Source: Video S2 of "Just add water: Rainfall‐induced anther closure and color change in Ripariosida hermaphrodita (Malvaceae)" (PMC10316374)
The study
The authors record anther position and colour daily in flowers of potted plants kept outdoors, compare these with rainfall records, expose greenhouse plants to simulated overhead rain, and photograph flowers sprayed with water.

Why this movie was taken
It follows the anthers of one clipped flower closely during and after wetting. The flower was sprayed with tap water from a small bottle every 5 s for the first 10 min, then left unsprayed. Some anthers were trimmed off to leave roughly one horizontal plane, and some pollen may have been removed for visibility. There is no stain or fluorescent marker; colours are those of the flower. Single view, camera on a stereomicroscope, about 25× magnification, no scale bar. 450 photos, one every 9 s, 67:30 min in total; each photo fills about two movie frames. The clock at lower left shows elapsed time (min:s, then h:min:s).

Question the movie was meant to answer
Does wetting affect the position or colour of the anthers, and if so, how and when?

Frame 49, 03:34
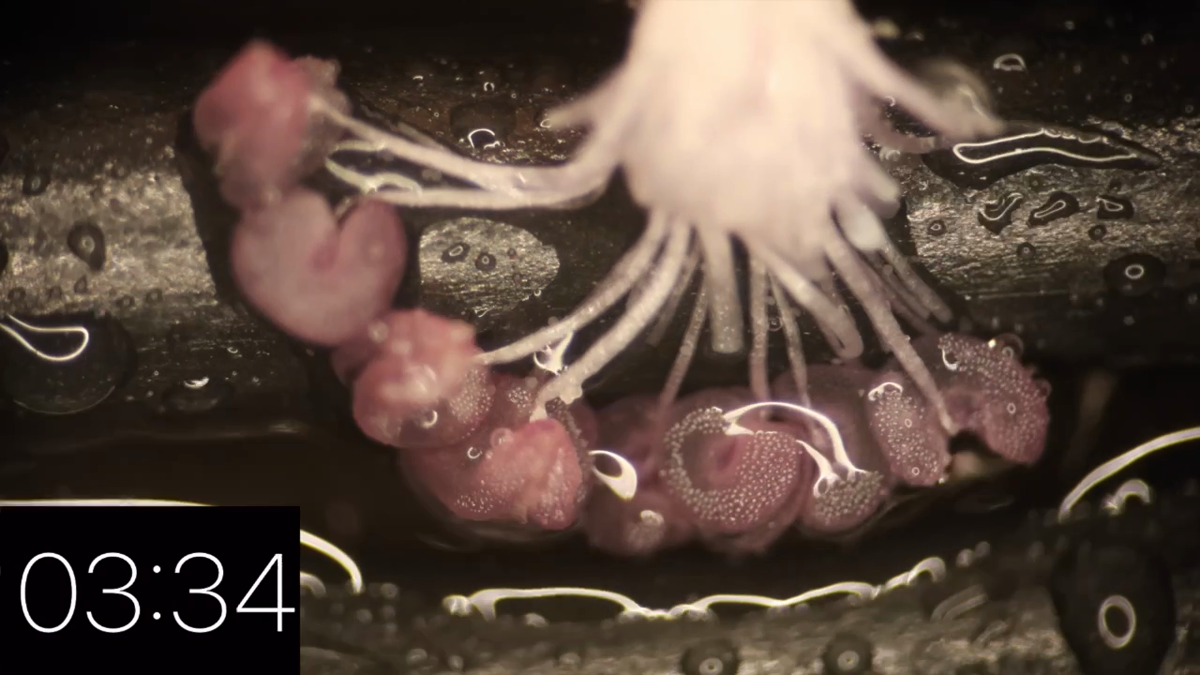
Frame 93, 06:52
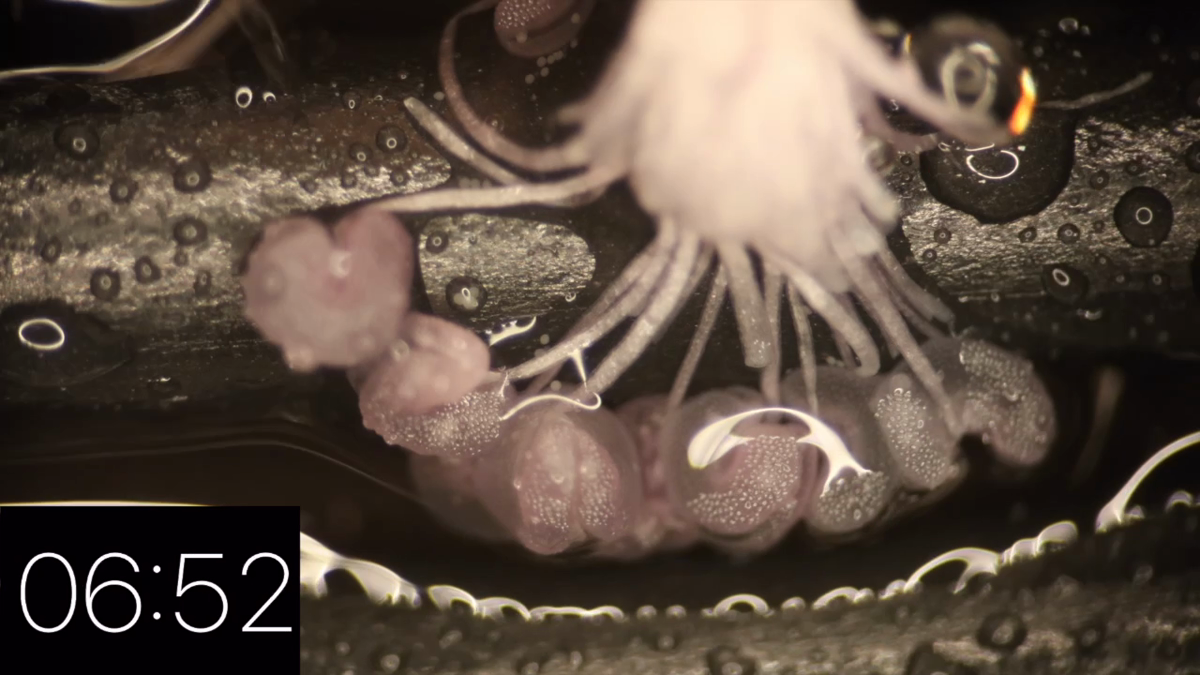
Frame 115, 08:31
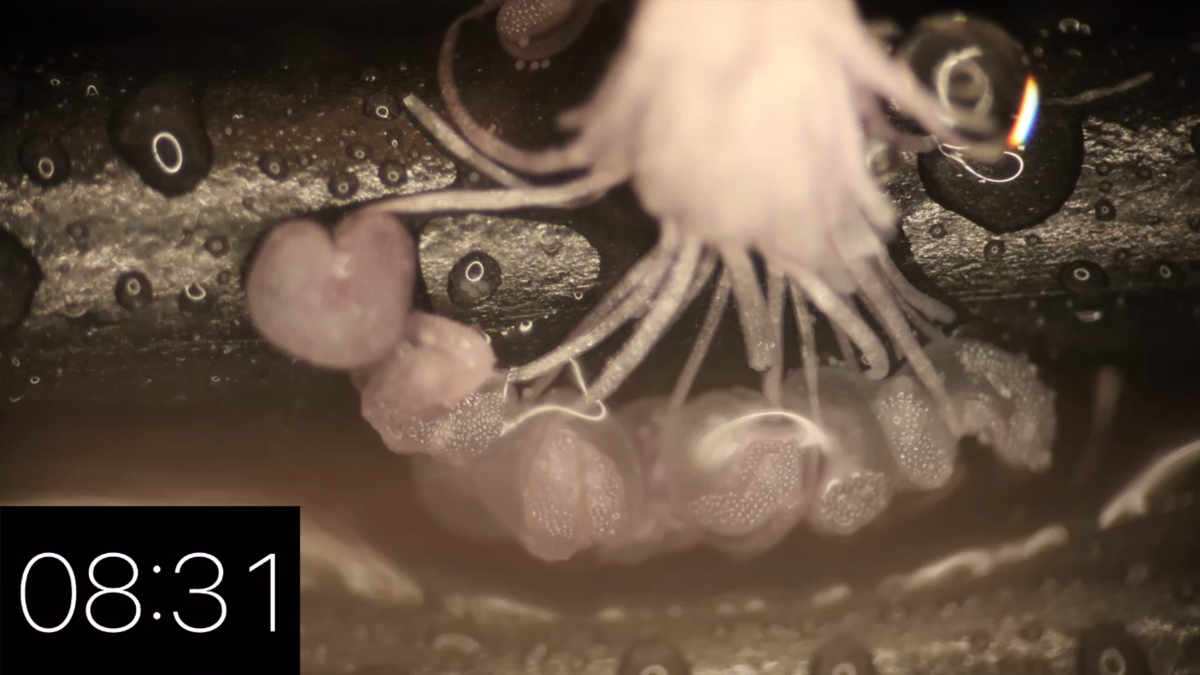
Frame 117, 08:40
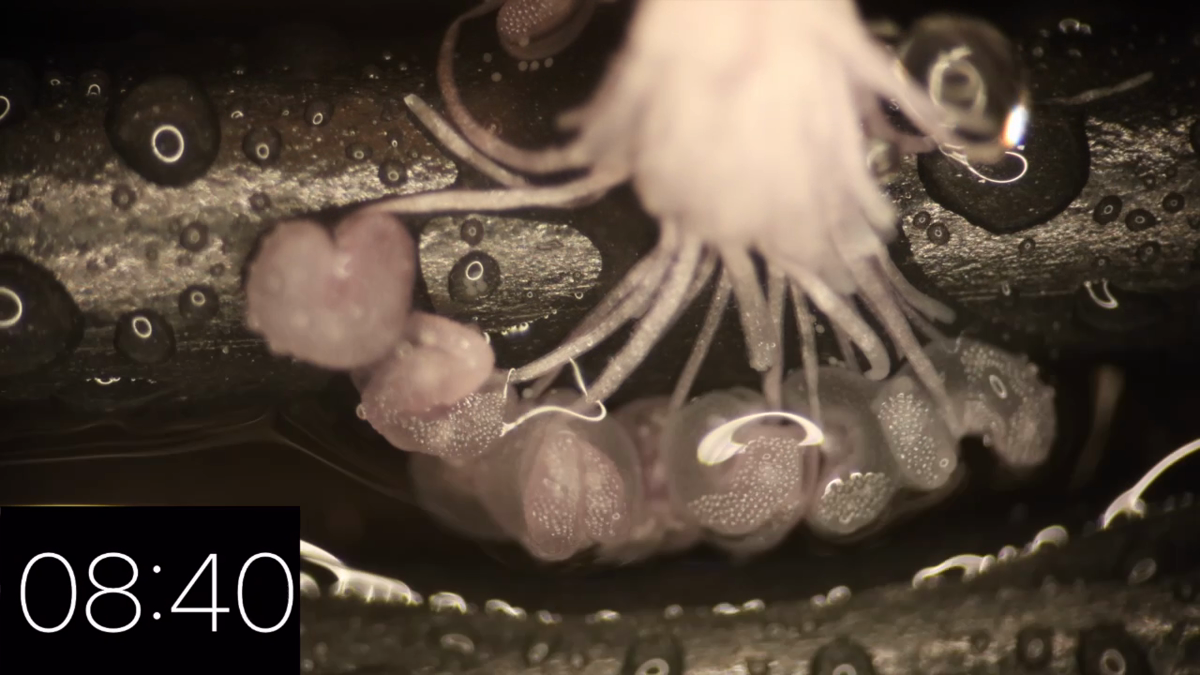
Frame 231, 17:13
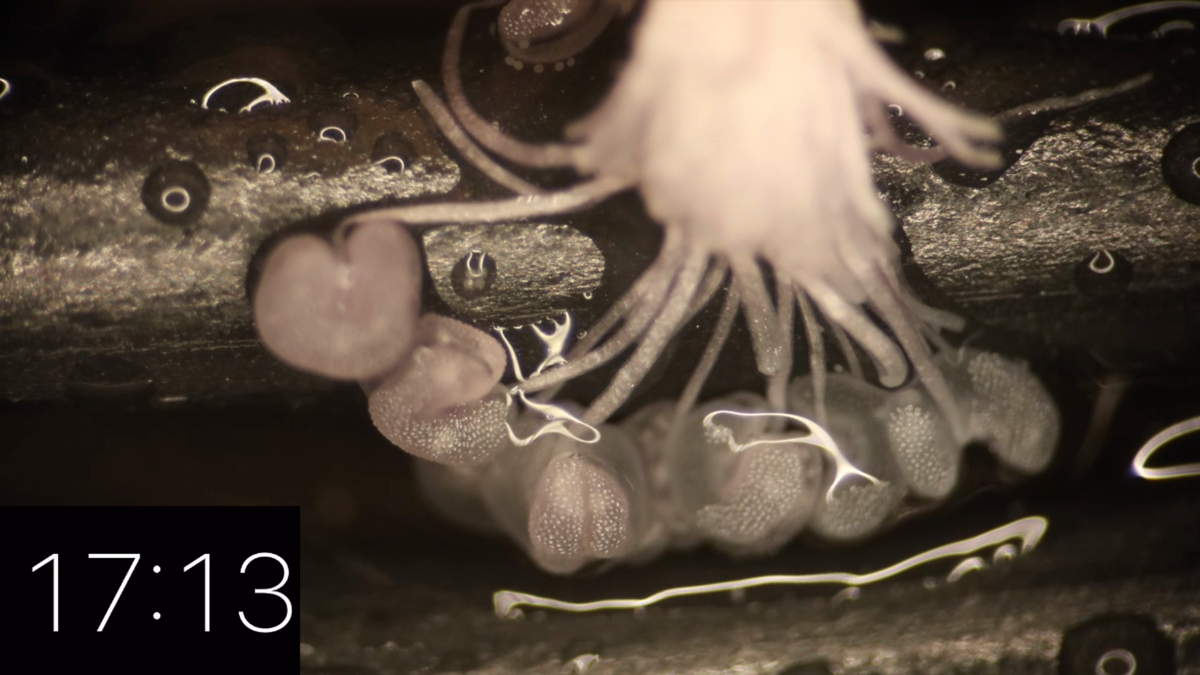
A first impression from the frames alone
Paling is decoupled from closure and is strongest in the anthers that sit in water. Seen: bending is essentially finished by 03:34, but redness keeps falling until roughly 25 min. The rightmost anther turns grey by about 07:46, the middle ones follow, and the more exposed left anthers stay pinkish-mauve much longer. The staminal column keeps its tone through the first 10 min. Inference: spreading of pigment over a larger wall cannot be the whole cause. Leaching of a water-soluble pigment into the surrounding water would explain the match with immersion and would imply leaky or dying epidermal cells. A colour change could then be a lasting record of past rain. Water optics remain an alternative.

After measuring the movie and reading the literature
Wet purple anthers keep fading after closing
In one sprayed Virginia mallow flower, all seven anthers measured kept losing purple after most had swollen shut, and they ended unequally pale, but the film cannot show where the pigment went or whether standing in water made the difference.

Two tests the idea needs could not be run. Water depth cannot be seen, so immersion was scored in 0 of 7 anthers; and no rinse water, dye, pH or drying test exists, so leaching is inference.

Open purple anthers of Ripariosida swell and shut when wetted, then pale. The first reader proposed that paling outlasts closure, is strongest in water, and reflects pigment leaching.

The first part holds in this flower. Redness (log red/green against the twig) fell in 10 of 10 regions on 7 of 7 anthers after 3.6 min, to about zero in four anthers and to 0.13 in the left kidney-shaped one. Most loss came before 10 min; the quoted 25-min end coincides with a camera step. One middle anther was still rearranging until 5.4 min. Outline or edges were steady in three anthers, crept 18-20 pixels in two, shifted with movement in one and were not measured in one.

The spatial part is real as an end colour, pinker left and neutral right, but not as speed: decay times overlap. Evidence against immersion as the cause: the left anther also touches a water film, and the smooth rim of one middle anther fades no faster than its core. In Video S1 the late-wetted right pair stays pinkest at 12.5-15 min against 5 of 6 left regions, 1 of 6 opposes, and the groups nearly meet by 22 min.

On mechanism, green light rose in 8 of 10 regions, and in 4 of 10 red stayed within 20%, which points to selective loss of green absorption. In 2 of 10 both fell, as clearing or reduced glare would give; in the other 4 both rose. So pigment loss or decolourisation is favoured, with optical change alongside, and the movie cannot separate the two; dark water hides any dilute tint. Arabidopsis anther wall cells die as anthers open. If this mallow does the same, rain would rinse already leaky cells rather than kill them; this is a lead only.

The paper already states that depigmentation continues after terminal size, calls it likely irreversible, and suggests pH change or anthocyanin loss; its figures and legends add no within-flower pattern. What remains new is a seven-anther time course and unequal end colours. Deciding tests: rinse-water absorbance, viability dye before wetting, and matched anthers given measured volumes of buffered water.

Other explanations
1. pH or hydration makes pigment colourless inside the tissue (0.35): fits the selective green gain; not separable here; named by the authors.
2. Swelling and spreading (0.1 as main cause after closure; important before it): paper reports doubling in size; L1, M2, R2 are steady afterwards, R1 and M3 edges creep, depth unseen.
3. Optical clearing, surface scattering or a water film (0.12 as main cause): supported by 2 of 10 regions darkening in red and green and by visible translucency; opposed by 8 of 10 brightening in green and 4 of 10 with nearly flat red.
4. Camera exposure or white balance (under 0.03): steps come later than most of the fall; column edge steady.
5. For the spatial pattern: different starting redness, wetting time, thickness or background rather than immersion (0.6): R anthers start less red than M1, decay times overlap, 7 anthers in one flower, 0 scored for immersion. L1 closed about when the R anthers did yet kept more, so wetting time alone does not explain it.

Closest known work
Nearest: PMC10316374 (opened, source): same fading after terminal size, same persistence, same anthocyanin-loss idea. Left as new: time course in 7 anthers, near-steady outline or edges in 3 of 7, and unequal end colour. PMC12107150 (opened, passages): Arabidopsis anther epidermis and endothecium die as anthers open; in the passages read no pigment and no rain fading. PMC12115288 (search opening only): flower closure protects pollen from rain in Ficaria; different organ. PMC10931936 (search opening only): gene-regulated anthocyanin fading over days, not wetting. PMC10766919 (search opening only): a material named after Diphylleia, not a test of clearing in anthers.

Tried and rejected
Pink water beside anthers at gain 3: no positive case, uninformative. Tint in the large S1 drop: may be a refracted image. Saturated column centre as control. Raw a* across exposure steps. Leaky L1 masks; flow run stopped with an error after 48 min, earlier values only. Immersion scoring by surface beads: cues conflict (R anthers beaded, L1 smooth but out of focus and in a wicked film). S1 early values in fixed boxes while anthers moved, and S1 'right low', empty until about 11 min. Generalising my first selective-absorption example (R1) to all anthers: only 4 of 10 regions show it.

